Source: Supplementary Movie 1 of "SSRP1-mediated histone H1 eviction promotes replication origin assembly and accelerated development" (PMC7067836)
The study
The authors use Xenopus laevis egg extracts and embryos to study how chromatin proteins affect DNA replication and the embryonic cell cycle. One protein is SSRP1, a subunit of the FACT chromatin remodelling complex. Early Xenopus embryos divide rapidly and synchronously until the mid-blastula transition (MBT), normally between cycles 12 and 14, when divisions become asynchronous.

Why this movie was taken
It compares control and SSRP1-overexpressing embryos. Embryos fertilised in vitro were injected at the one-cell stage with about 4 nl of buffer (top panel) or Myc-SSRP1 mRNA (lower panel); a bright horizontal bar separates the groups. The movie description mentions twelve embryos, but more are visible in the frames. Imaging is by colour stereomicroscope with fibre-optic illumination; there is no fluorescent marker. Frames were taken every 3 min over about 8 h (158 frames). No clock or scale bar is printed; the exact time of the first frame after fertilisation is not stated.

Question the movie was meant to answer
Does injecting SSRP1 mRNA change the number or timing of early embryonic divisions compared with buffer, and if so, how?

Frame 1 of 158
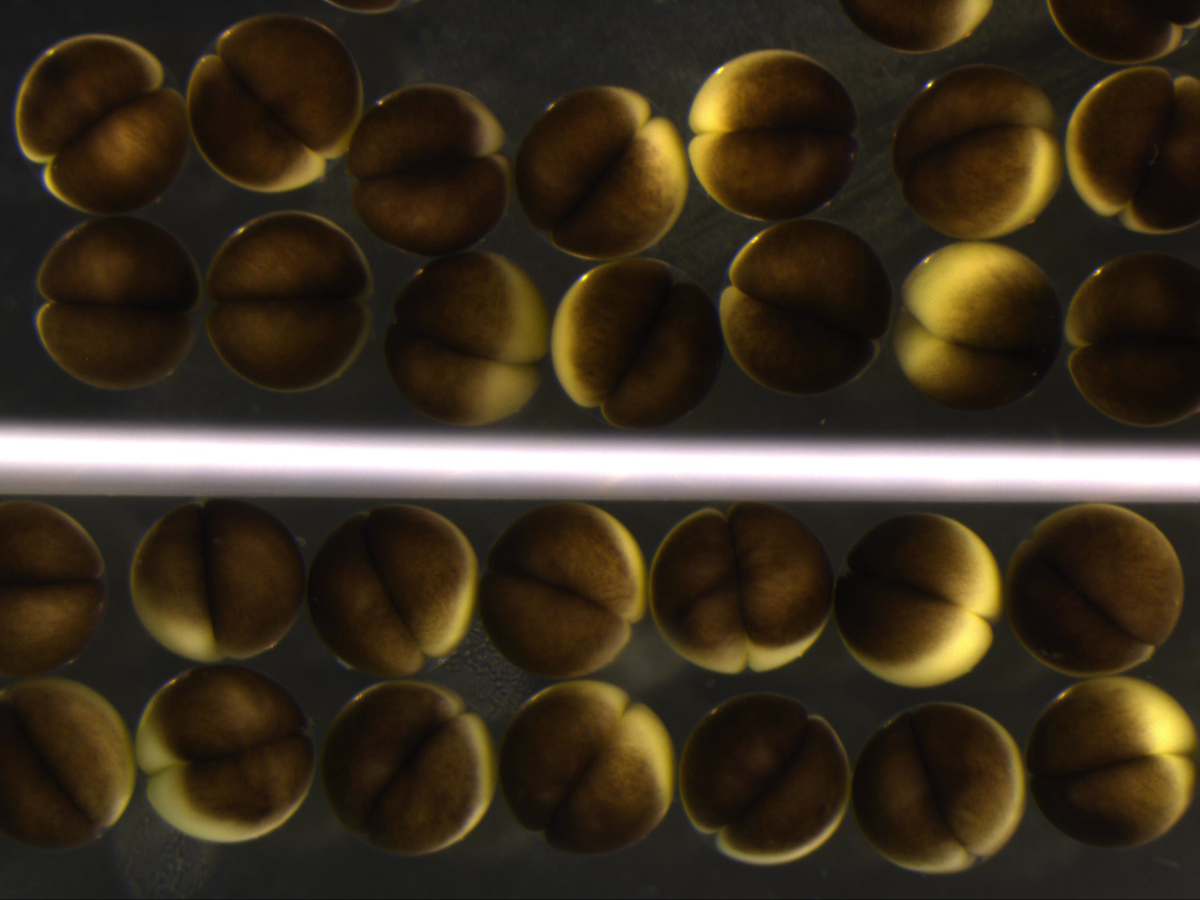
Each sphere is a Xenopus embryo, with a melanin-pigmented animal hemisphere and a pale, yolky vegetal one. In early Xenopus development, maternal stores of cyclins, histones and replication factors drive rapid alternating S and M phases, known to take about 30 minutes per cycle after the longer first one. There are almost no gap phases, little transcription and no growth, so cleavage divides the egg into ever smaller cells until the rising ratio of DNA to cytoplasm helps trigger the MBT. FACT, which contains SSRP1, handles histones and helps replication machinery pass through nucleosomes. The experiment asks whether extra SSRP1, translated from injected mRNA, changes the number or pace of these cycles.

Nearly all embryos in both groups are now at the two-cell stage: a first furrow crosses the pigmented animal cap, and where the pale margin is visible it notches that too. In two SSRP1 embryos, one blastomere carries a partial extra groove that fades before the vegetal margin, while its sister is smooth. This could be a precocious or stalled second furrow, or only a fold of the cortex, and it cannot establish a treatment effect. The two groups therefore start closely matched, as expected if little SSRP1 has yet been made, and neither injection has prevented first cleavage.

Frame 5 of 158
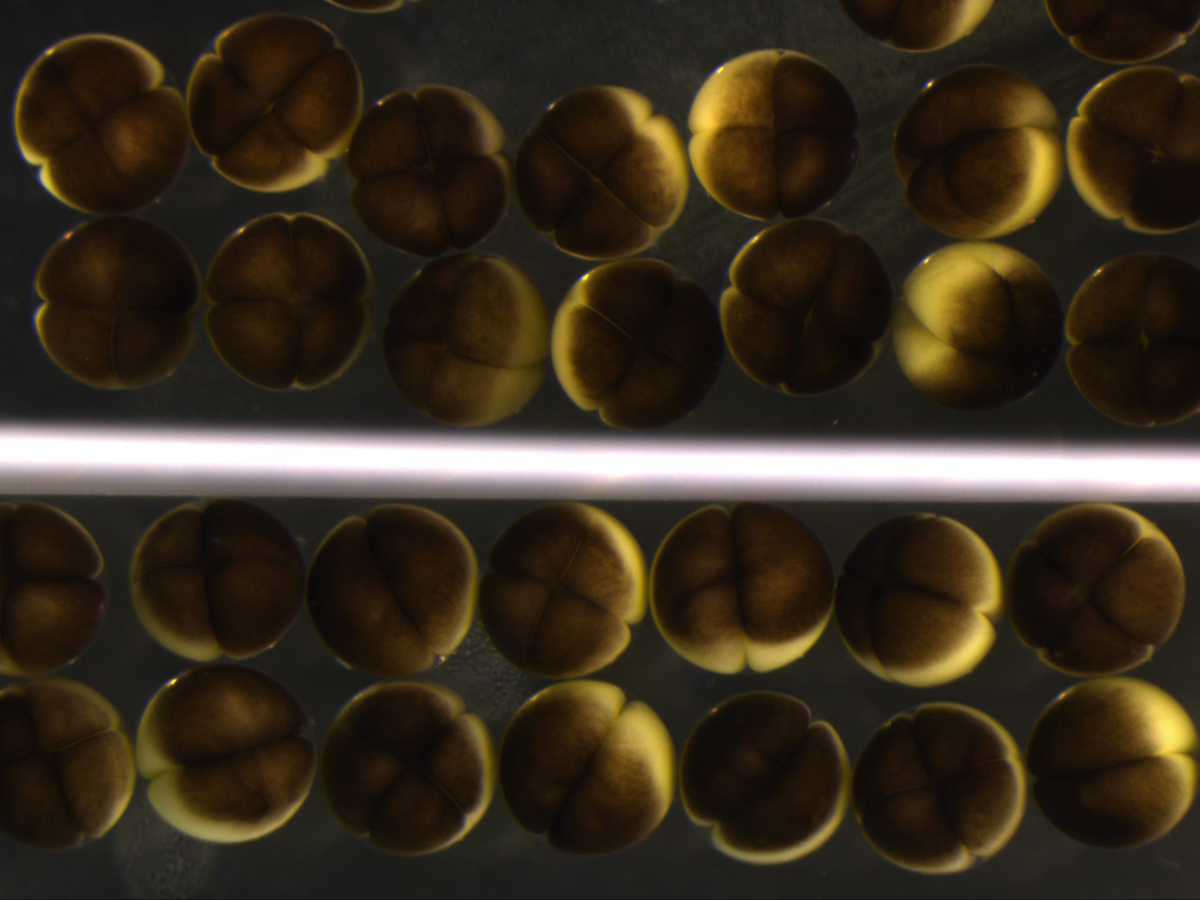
The embryos are leaving their second mitosis, and most now carry a second furrow at right angles to the first, making four cells. Furrows first show in a few embryos about 6-9 min into the interval, including one in the SSRP1 group, and are widespread by its end. This tight timing fits a maternal CDK1-cyclin B clock. In each cell an actomyosin ring is probably constricting the cortex where the spindle's asters meet, and the thin pale lines along some fresh furrows are probably newly inserted, unpigmented membrane.

Nearly all controls have begun this cleavage, but only about half of the SSRP1 embryos clearly have; several still look two-celled. That lag of minutes may reflect fertilisation or injection timing, or furrows hidden by embryo tilt, so it is weak evidence for slowing by SSRP1.

The partial groove in two SSRP1 embryos hardly moves during these 12 min, and the sister cells stay undivided. An active furrow would normally deepen and lengthen in that time, so the groove is probably a stalled furrow or a cortical fold rather than an early cleavage.

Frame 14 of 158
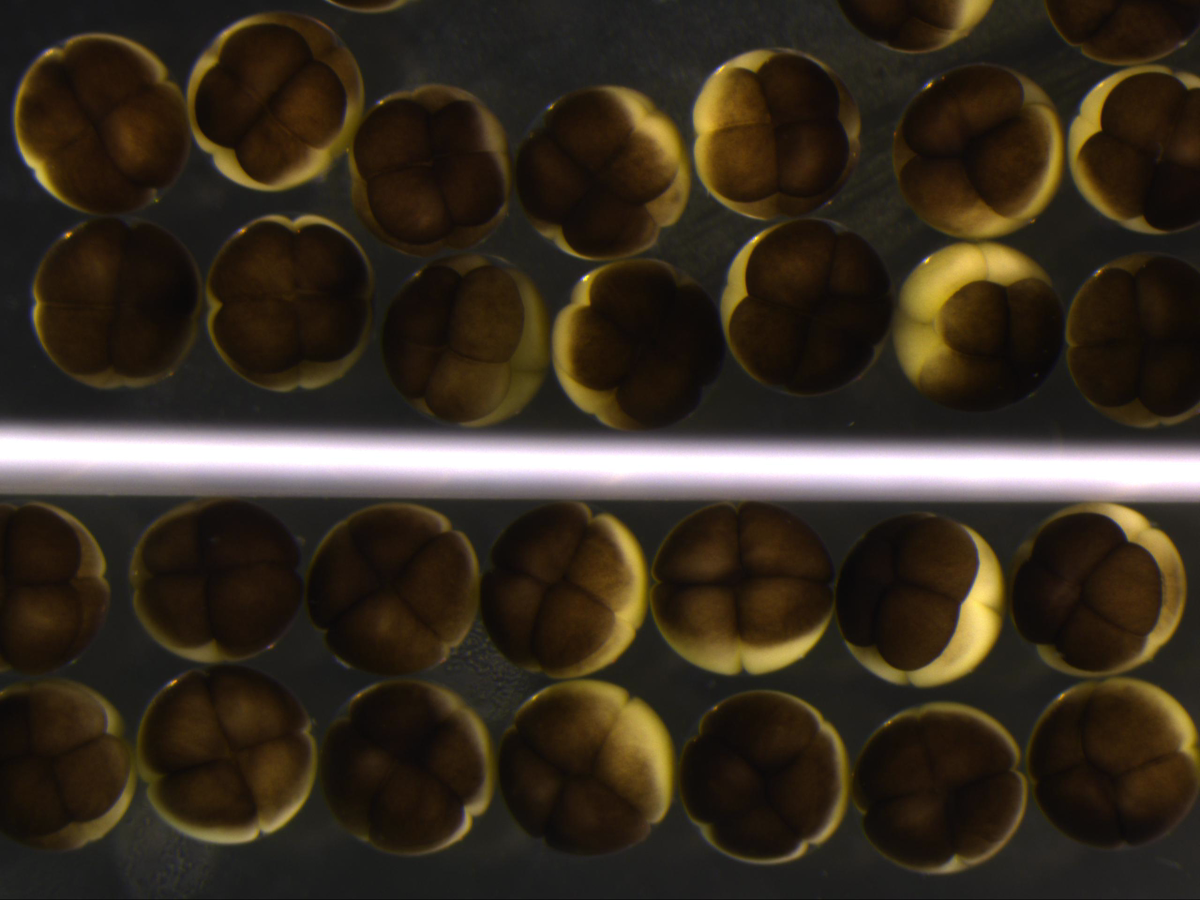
Both groups complete second cleavage, and the leading embryos then enter the third. The lagging SSRP1 embryos gain their missing furrows within about 6-9 min, so their delay was brief. In the two SSRP1 embryos with a partial groove, a fresh thin furrow now crosses both blastomeres within the same 3-6 min, running along or near the old groove. Their sister cells therefore cleave in step, so the groove was not a completed early division.

After a pause, probably S phase and mitotic entry, the third furrow runs around the embryo rather than through the poles. It separates four small pigmented animal cells from larger, paler vegetal ones, as visible in many controls. In *Xenopus*, spindles now align along the animal-vegetal axis, and yolk displaces them animalward, making this division unequal.

Third furrows follow second ones by roughly 25-30 min, close to the known cycle length. Most controls show them by the end, but only about four SSRP1 embryos clearly do. This looks like the earlier offset of about 3 min carried forward, so slowing by SSRP1 remains unproven.

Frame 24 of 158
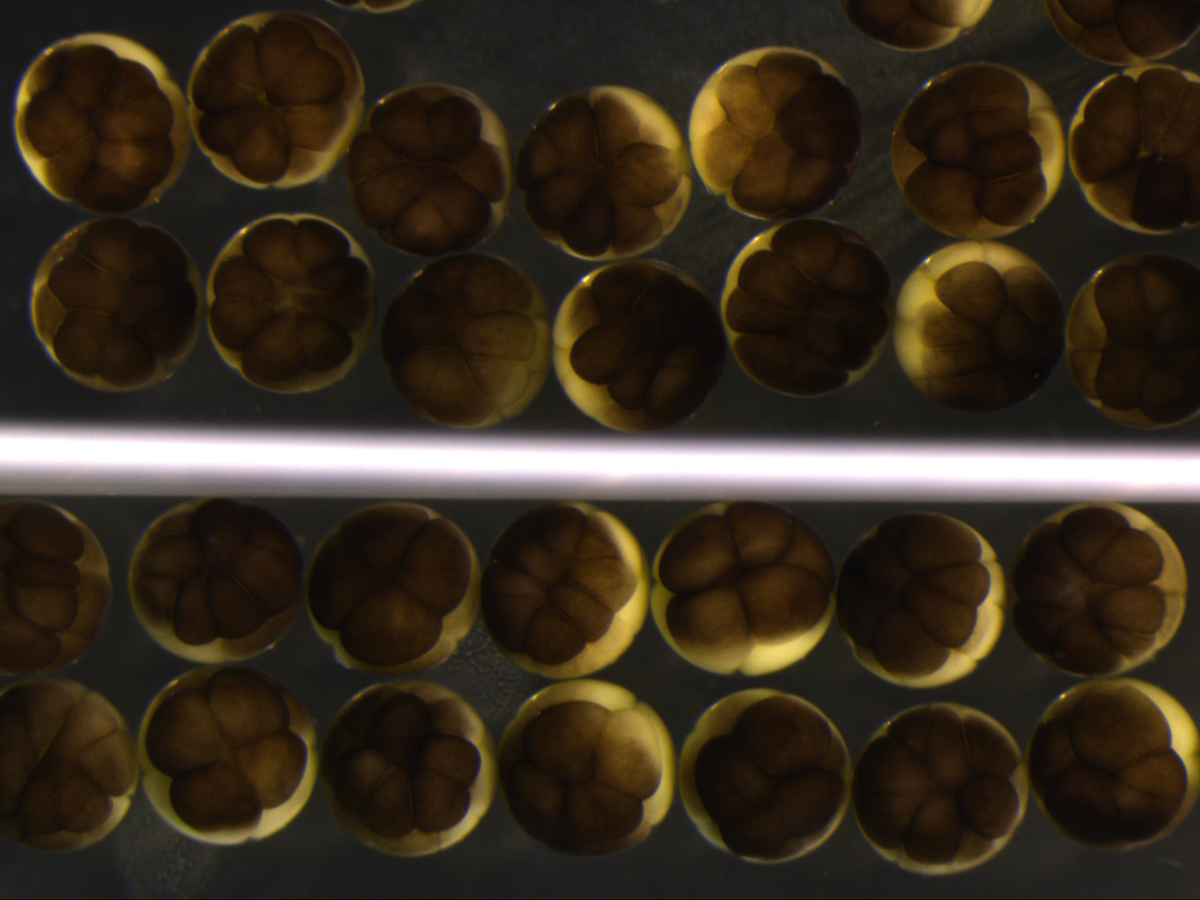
Both groups pass through another full cycle. The remaining SSRP1 embryos complete third cleavage within about 6 min, the cells then round up quietly for roughly 15 min, probably spanning S phase and mitotic entry, and the fourth furrows follow. These run along animal-vegetal meridians and halve each of the four pigmented cells, giving rings of about eight animal cells. In *Xenopus*, spindles at this stage tend to lie along the cell's long axis, so the flattened animal cells probably divide sideways. The yolky vegetal cells are mostly hidden, so I cannot judge their division.

Faint furrows appear first in a few controls and deepen across nearly all of them within about 9 min. One SSRP1 embryo furrows almost as early, and about half have clearly done so by the end, while others still show four animal cells. The lag is similar to that at second cleavage and has not grown. This favours an early timing offset over lengthening of each cycle by SSRP1.

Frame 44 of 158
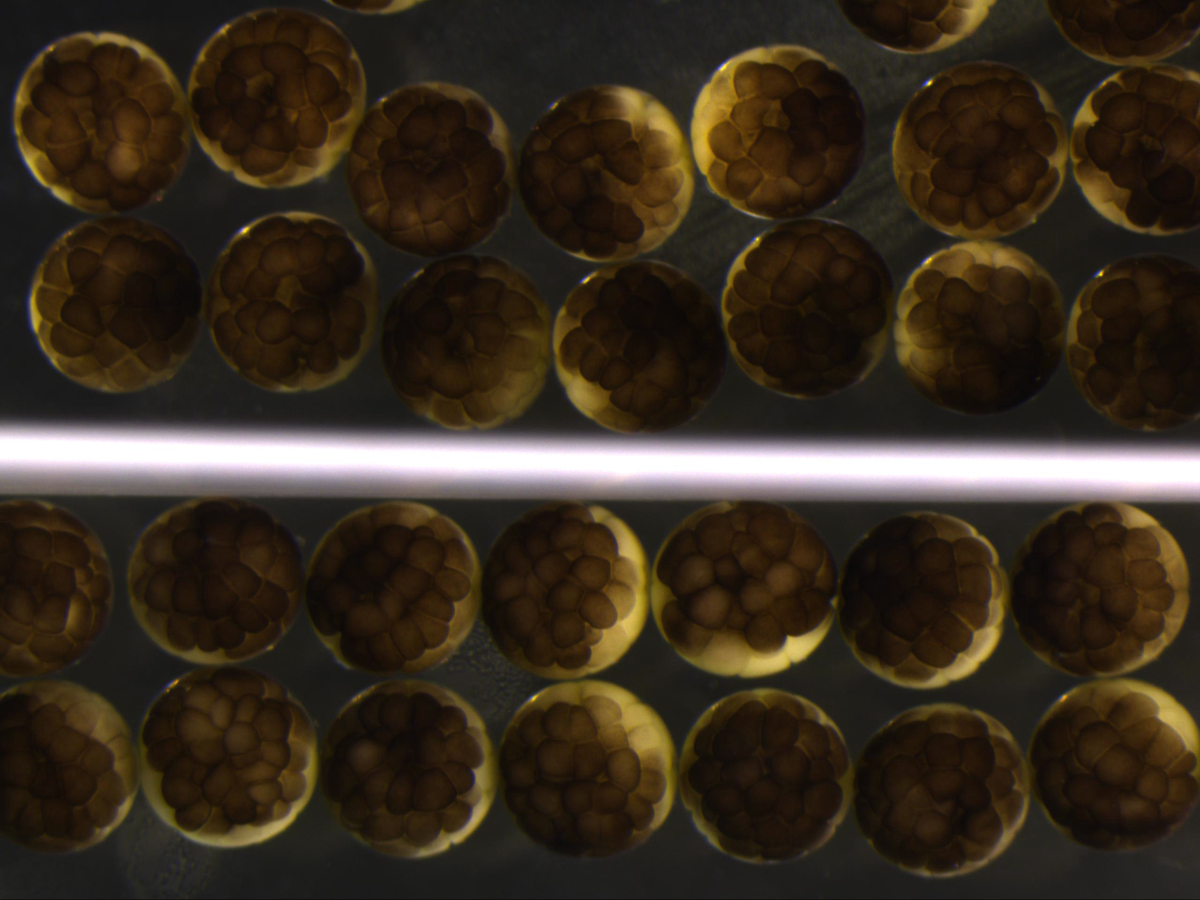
Both groups keep cleaving at full speed, passing through fifth cleavage and, in most embryos, sixth. The last embryos with four animal cells, all SSRP1-injected, divide within about 9 min. Fifth furrows then split each ring of eight animal cells into inner and outer tiers, and a further round leaves a mosaic of smaller cells by the end. Embryo size barely changes, so DNA and nuclei multiply in a nearly fixed cytoplasm, moving the embryo toward the MBT. Thin pale borders along fresh furrows again suggest newly added, pigment-poor membrane.

Bursts of surface change mark each cleavage and recur about every 28 min in both groups, and one SSRP1 embryo furrows before the control beside it. The typical SSRP1 embryo stays about 3 min late without falling further behind. This supports an early timing offset, with no sign so far that SSRP1 lengthens the cycle. Myc-SSRP1 is probably accumulating by now, but the movie cannot show it, so any effect may come nearer the MBT.

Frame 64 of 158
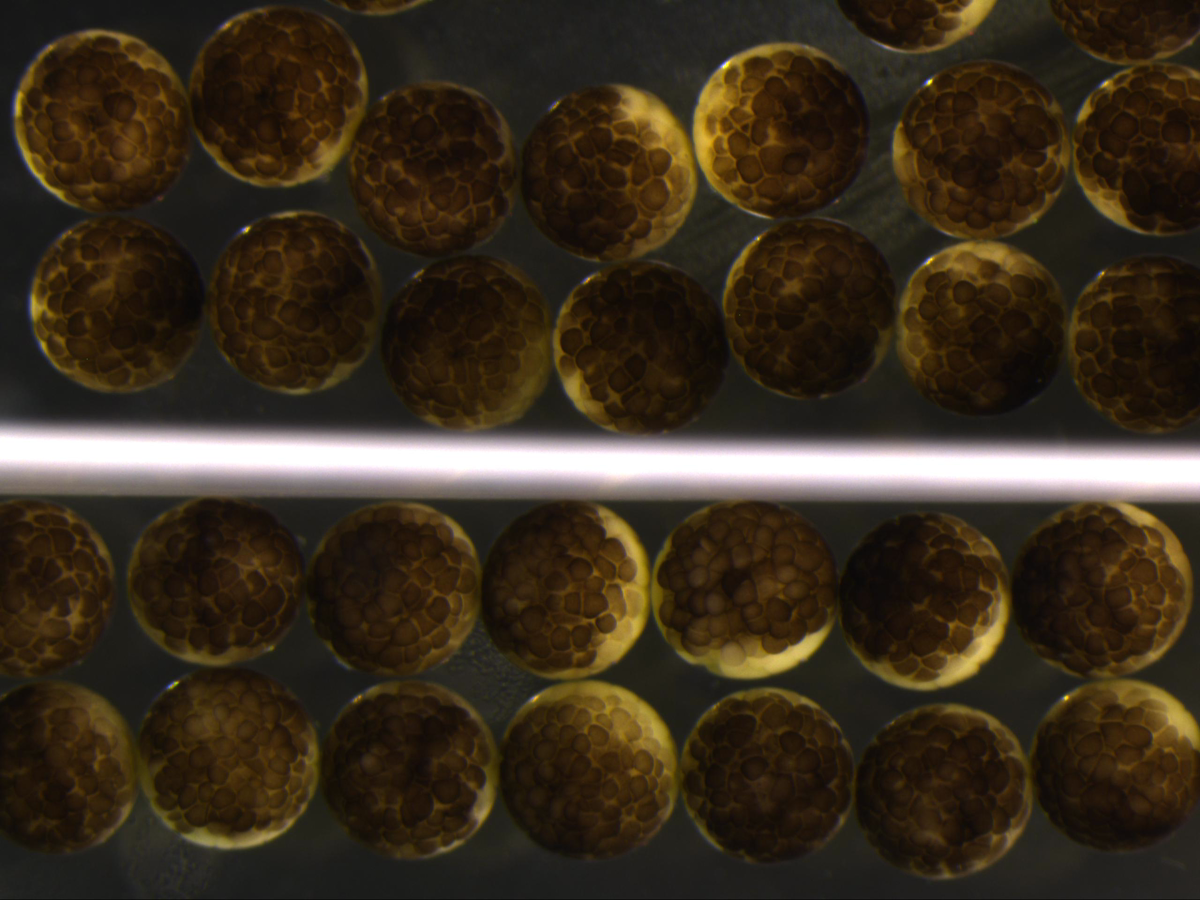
Both groups keep their fast embryonic cycle, and the animal cells go through about two more rounds of division in the hour, probably the seventh and eighth. The cells shrink in steps while the embryos stay the same size, as expected if maternal stores still support replication and mitosis with no growth between.

By the end, paler borders separate rounded pigmented cells in most controls and several SSRP1 embryos, probably fresh, pigment-poor membrane exposed by recent furrowing. Other SSRP1 embryos have tighter, smoother borders, which could simply be a different cycle phase, since these borders come and go. One SSRP1 embryo, tilted to show its vegetal side, still has coarse cells when its neighbours are finer, but it too divides by the end.

Final cell sizes overlap between groups, so SSRP1 has not visibly stopped or slowed division. The MBT is probably still several cycles away, which leaves the main test ahead.

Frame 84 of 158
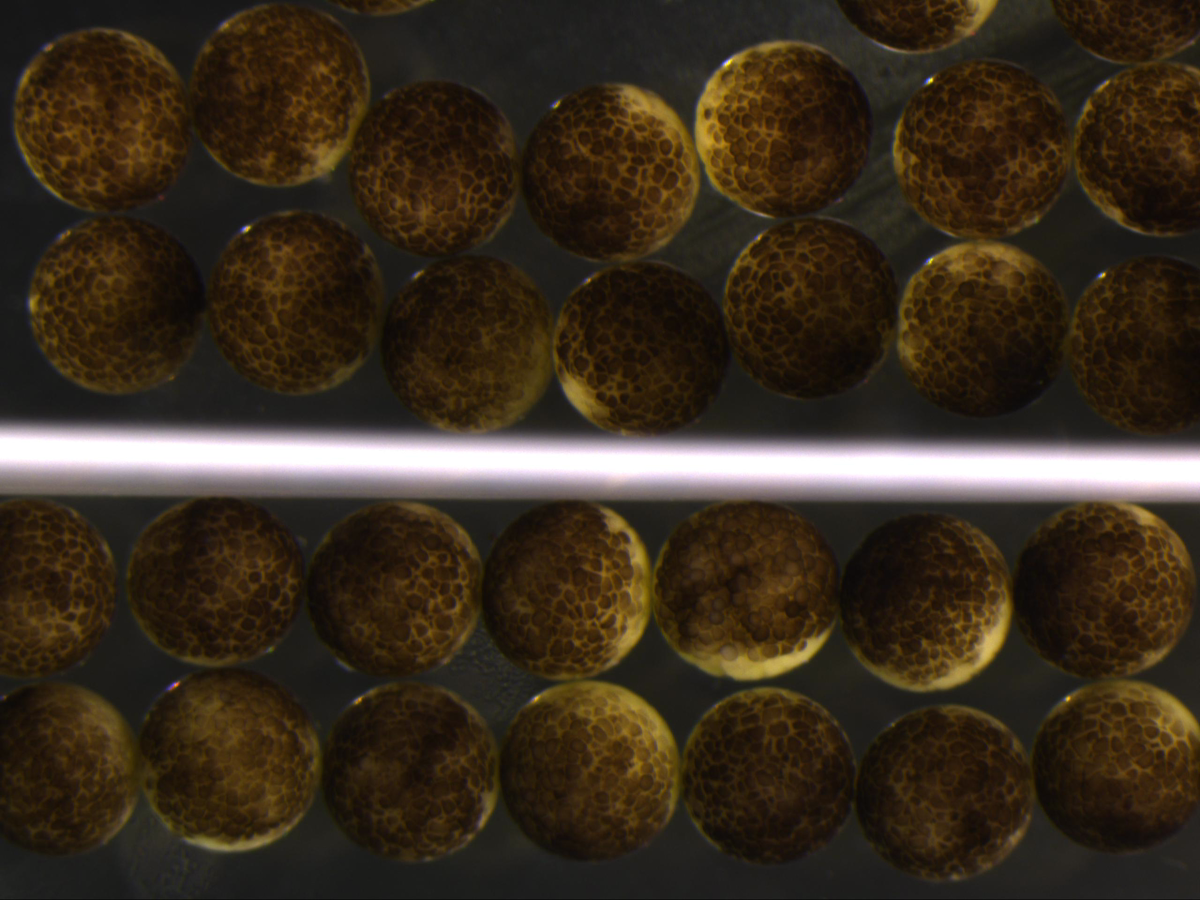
The embryos are still in their fast, growth-free cycle: over this hour the animal cells of both groups go through about two more rounds of division, probably the ninth and tenth. Their diameter falls to roughly half, as expected if most of these divisions split cells within the surface sheet. Each round doubles the nuclei in unchanged cytoplasm, so histones and replication factors per genome are probably approaching the limit that, in other *Xenopus* work, helps slow the cycle at the MBT.

Final cell sizes overlap between controls and SSRP1 embryos, and the mosaics stay fairly even within most embryos, so I see neither early slowing nor extra divisions with SSRP1.

The exception is one SSRP1 embryo whose animal surface is lumpy, with a hollow and some large, rounded cells bulging among smaller ones. Its cells were already loosely packed an hour ago. Some still divide, so local injection damage or weak adhesion is more likely than a global cycle arrest, though an SSRP1 effect cannot be excluded.

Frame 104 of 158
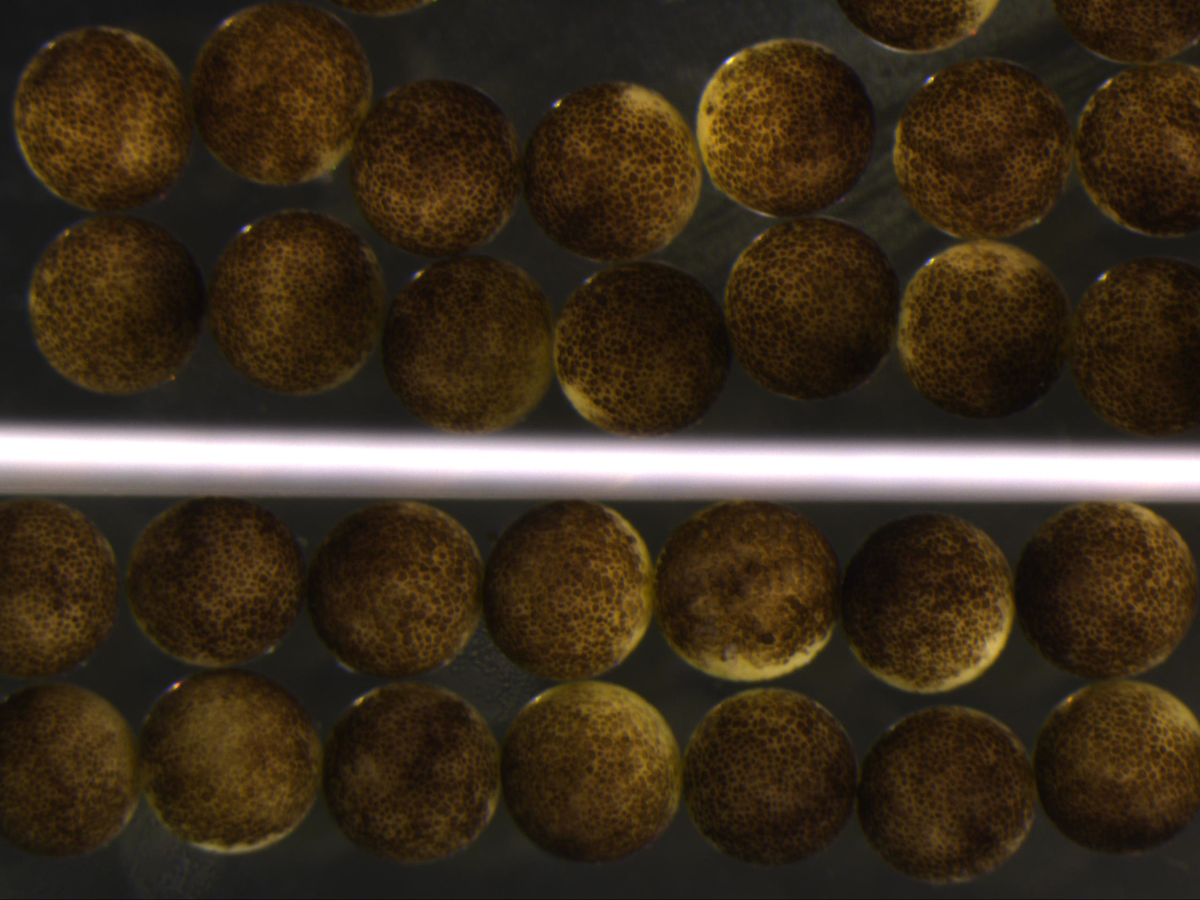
Both groups go through the eleventh and twelfth cleavages without growth as they approach the usual MBT window. The eleventh still comes on time, about 27 min after the tenth, but the step from eleventh to twelfth takes slightly longer, about 28 min in controls and 29 min in SSRP1 embryos. Spacing between animal surface cells falls to only about 70%, whereas two rounds entirely within the sheet would halve it. Some divisions have therefore probably sent a daughter inward.

Different regions of one embryo still divide within about 3 min of each other, so the lockstep cycle largely holds. A local exception appears in one control: a dark cell and its neighbour, probably sisters from the eleventh cleavage, stay large while the cells around them divide at the twelfth. Control and SSRP1 cell sizes still overlap, and every embryo measured in both groups completes both rounds. If Myc-SSRP1 is abundant by now, it has not clearly altered the pre-MBT cycle; an effect on when the cycle slows would have to show later.

The lumpy SSRP1 embryo also divides, although it reaches each round last: much of its animal surface becomes finely cellular but stays uneven, with a few rounded cells near the vegetal margin. This weakens the case for global arrest and favours local damage or poor adhesion.

